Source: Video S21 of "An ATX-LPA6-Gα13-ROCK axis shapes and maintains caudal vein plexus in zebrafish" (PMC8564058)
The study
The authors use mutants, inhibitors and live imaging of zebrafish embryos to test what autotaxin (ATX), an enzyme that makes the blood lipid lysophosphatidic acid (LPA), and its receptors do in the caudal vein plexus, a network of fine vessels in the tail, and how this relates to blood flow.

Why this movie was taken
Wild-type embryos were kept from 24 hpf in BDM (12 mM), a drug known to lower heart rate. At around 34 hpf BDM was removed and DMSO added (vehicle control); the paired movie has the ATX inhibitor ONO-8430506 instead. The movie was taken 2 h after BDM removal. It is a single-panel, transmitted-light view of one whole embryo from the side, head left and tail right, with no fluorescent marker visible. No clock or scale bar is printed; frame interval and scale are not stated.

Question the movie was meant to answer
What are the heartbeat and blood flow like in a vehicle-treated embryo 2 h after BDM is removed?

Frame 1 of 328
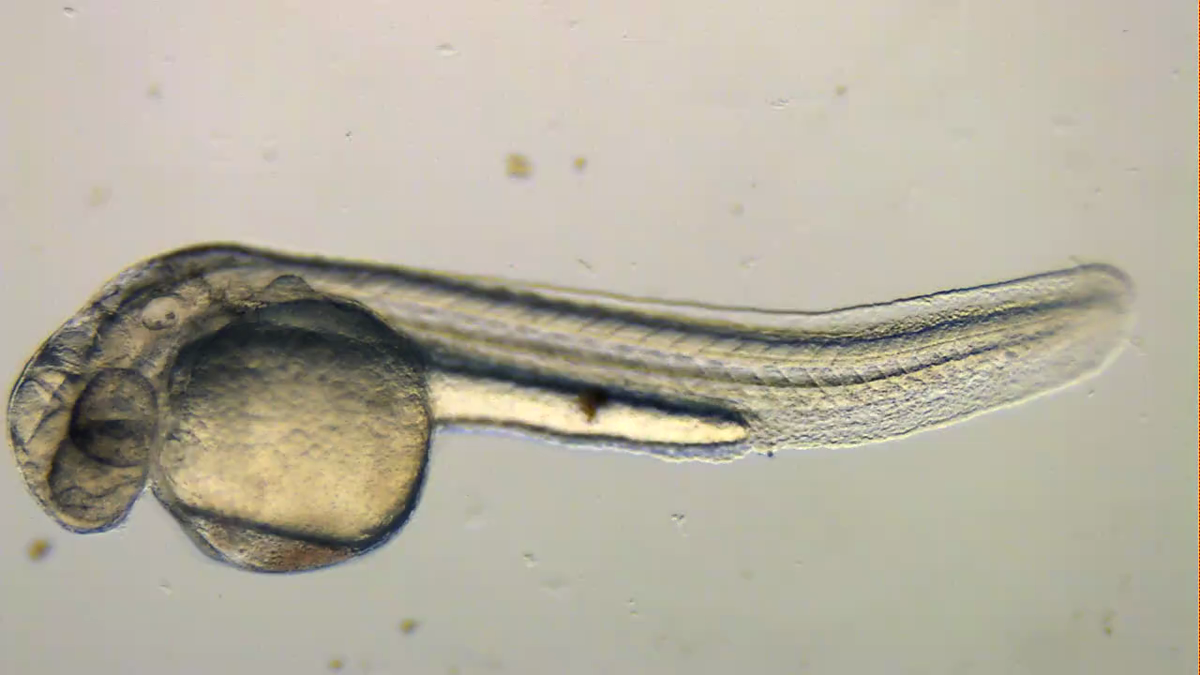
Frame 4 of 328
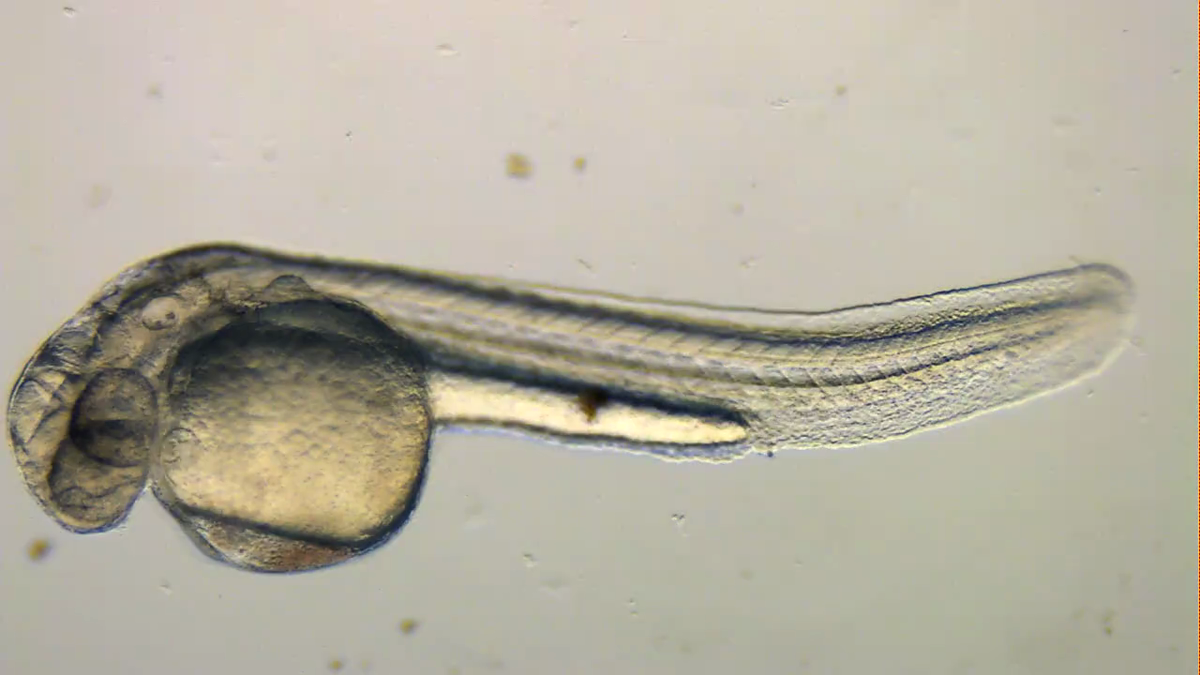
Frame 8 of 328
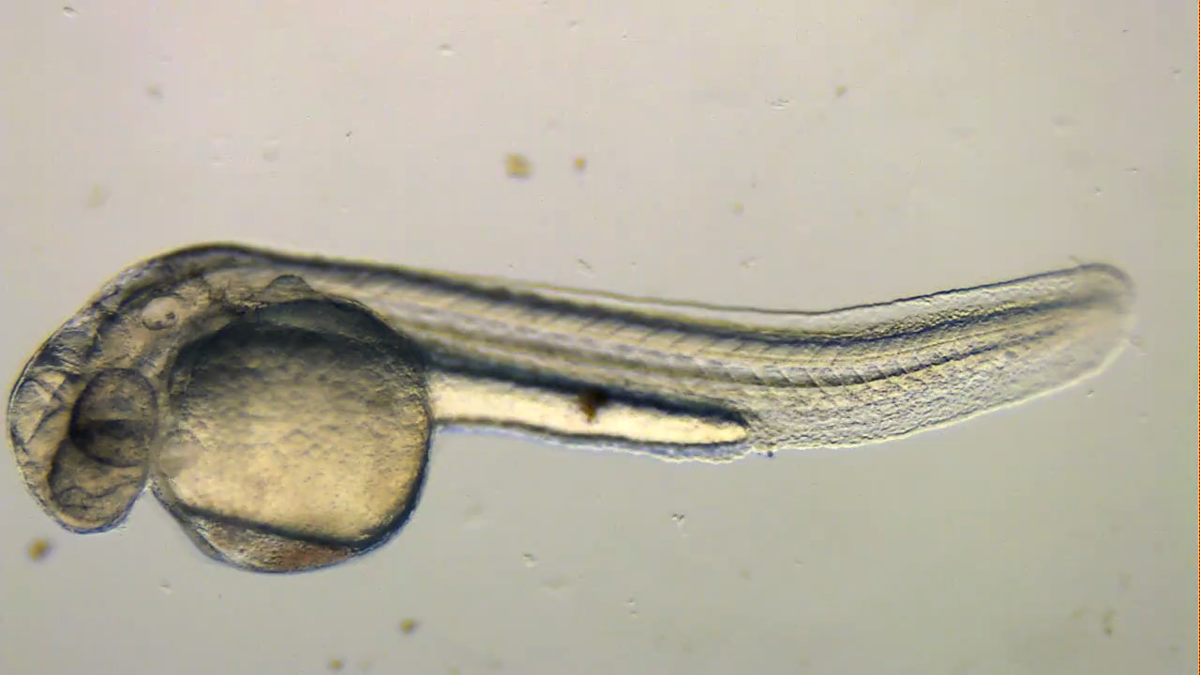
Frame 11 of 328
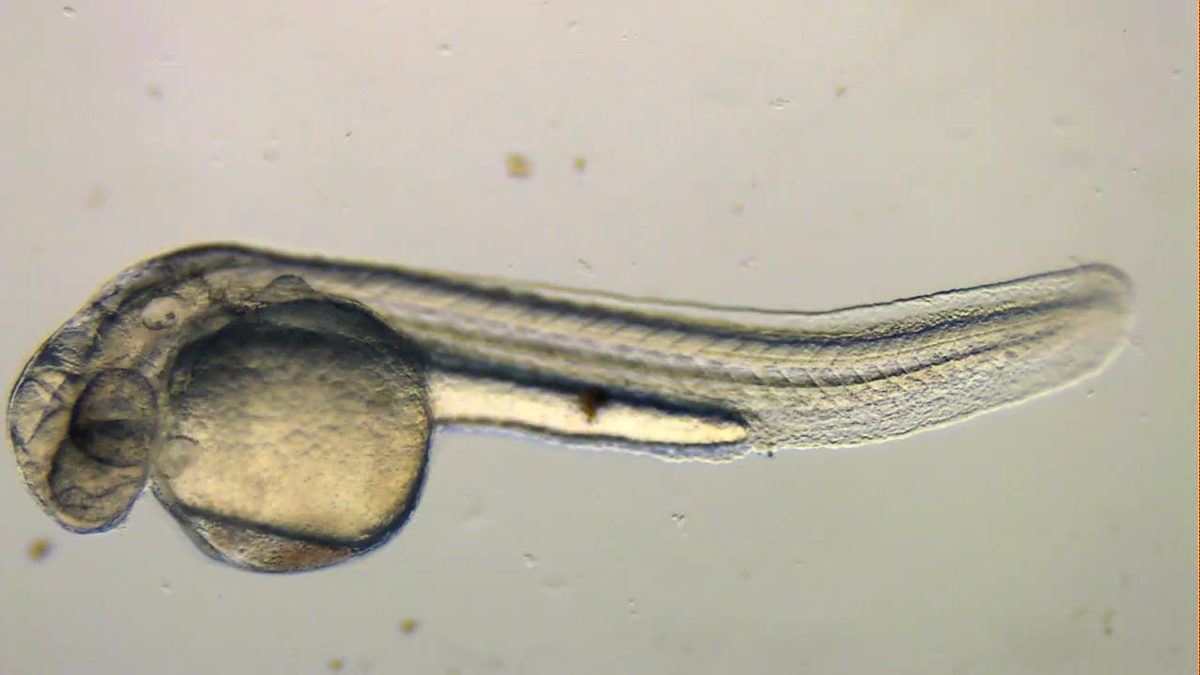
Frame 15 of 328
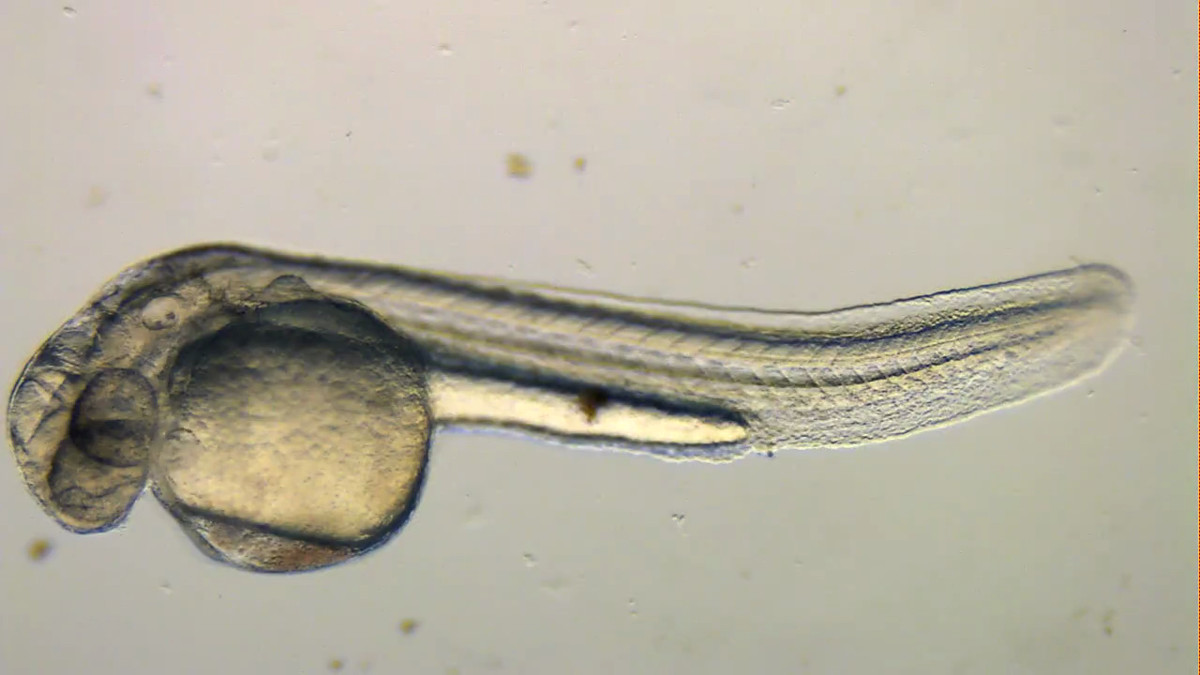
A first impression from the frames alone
Red cells stay pooled under the yolk although the heart beats regularly. Frames: a haemoglobin-tinted mass persists with nearly the same extent through about 24 beats, while the earlier notes record only single bodies or small groups moving in the plexus. Knowledge: circulation normally starts around 24-26 hpf, when this embryo entered BDM, and primitive red cells must detach and enter the flow. Inference: wall motion and red-cell mobilisation may recover separately. Cells may never have entered circulation, may adhere or aggregate, or may be sedimented where flow is too weak to lift them. The plexus may then receive mainly plasma flow, with few red cells, so a beating heart would not guarantee restored wall shear. A slow but balanced inflow and outflow would look similar.

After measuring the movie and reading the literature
Blood pool under the yolk still slowly exchanges
In one fish embryo filmed two hours after a heart-slowing drug was removed, red cells still fill a wide space under the yolk despite a regular heartbeat, but most of that pool is being rearranged, its front drifts toward the heart, and only its red rear moves very slowly; why it is there was not tested.

What is missing comes first. There is no untreated sibling, no earlier or later view of this embryo, no cell marker and no plasma tracer, so no cause could be tested. Each condition is one embryo.

The first reader saw a red mass under the yolk that outlasts some 24 heartbeats. It is there in all 17 zoomed frames viewed, while the heart beats every 13.5 frames, and its reddest part shows no clear loss of colour.

The mass is not simply stagnant. Between x 250 and 300 the texture is almost wholly replaced within 225 frames (correlation 0.02 to 0.13). The red rear wedge changes slowly, to 0.48 or 0.54 depending on the box, lower than any of 191 fixed patches of similar contrast needs (0 of 191 at or below 0.48). Its extreme tip does look fixed (0.85). Net drift toward the heart is shown only at the front, in 20 of 22 time blocks. In the middle the interval includes zero, and the rear has none. A strip on the yolk side, probably the common cardinal vein, moves down toward the pool. Against a simple stream, the front keeps part of its texture (0.66 to 0.54). Compression hides slow, faint motion and affects the low-contrast rear most.

The space itself differs between embryos. Its median depth is 42 and 49 pixels in 2 of 2 washout embryos, 14 and 12 in 2 of 2 wild types without washout, and 24.5 in an ATX mutant that never had BDM. So washout is not required; weak flow is a possible common factor, not a tested one.

The tail comparison is weaker. Separate bodies pass in the washout tails and dense streaks in the S1 aorta, yet wild-type S11 has nearly as few moving tail pixels as the main embryo (811 against 716). Heart periods suggest slower hearts after washout only if frame rates match.

I favour a widened venous inflow with partly recovered circulation and a poorly swept rear corner, at 0.55. Cells that never entered the circulation cannot account for the replaced part; adhesion, settling and developmental delay remain open for the rest.

Figure 7 is the only figure of this experiment and shows tail vessels alone; the supplement has no washout data. The passages read say that flow resumed and do not mention a pool. The nearest opened paper links BDM to poor tail perfusion without washout. What remains new is a modest description: recovery at two hours, called resumed, still leaves a wide, unevenly exchanging pool. Photoconverting the wedge beside untreated siblings would decide it.

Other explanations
1) Cells never entered the circulation or never detached. Against for the pool as a whole: x 250-300 turns over (0.02-0.13) and bodies travel in the tail. Possible for the rear tip (0.85). Probability 0.08. 
2) Adhesion or loose aggregate in the rear. For: red, no net drift, slow. Against: texture falls to 0.48-0.54 where 0 of 191 fixed patches do. Needs a marker or photoconversion; not run. 0.12. 
3) Settling by gravity. Needs tilting or remounting; not run. 0.10. 
4) Developmental delay or oedema from ten hours of BDM, without a continuing output deficit. For: wide gap in both washouts. Against: none measured; younger untreated embryos were not filmed. 0.15. 
5) Compression alone produces the stillness. It adds to it and cannot explain the colour or the gap width. The front-rear difference may be partly codec.

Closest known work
Nearest opened: PMC6026200 (passages). BDM (6 mM) lowered heart rate to 76 from 112 bpm and reduced tail perfusion and vessel area at 30 hpf. Same drug, organ and heart-flow link; differs in dose, no washout and no yolk pool in the passages read. 
PMC7653363 (passages): slc39a5-deficient embryos keep normal heart rate and red-cell number while cells accumulate in the tail plexus. Same kind of separation between heartbeat and cell distribution; different site and cause. 
PMC8564058 (source, opened): flow resumes after washout; pool not described. 
Not opened: PMC5054008, PMC10721208 (search hits on red-cell modelling). 
Left as new: only the description of a wide, unevenly exchanging ventral pool 2 h after BDM washout. Venous pooling in weak circulation is known from memory; I found no open paper to cite for it.

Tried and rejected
Beat-locked power: pool patches 0.8-2.1 against 57.6 in the heart, so no pulsatile pool motion shown. Front colour area fell from 539 to 434 px but jumped with refreshes; not used. Mean drift in the middle of the pool: confidence interval includes zero, so my earlier statement that the front two thirds moves heartward is narrowed to the front. My earlier statement that compression acts equally across the embryo was wrong. Tail-pixel counts do not separate groups. First motion maps ran out of memory and were redone. Searches for red-cell release and BDM washout found no direct match.

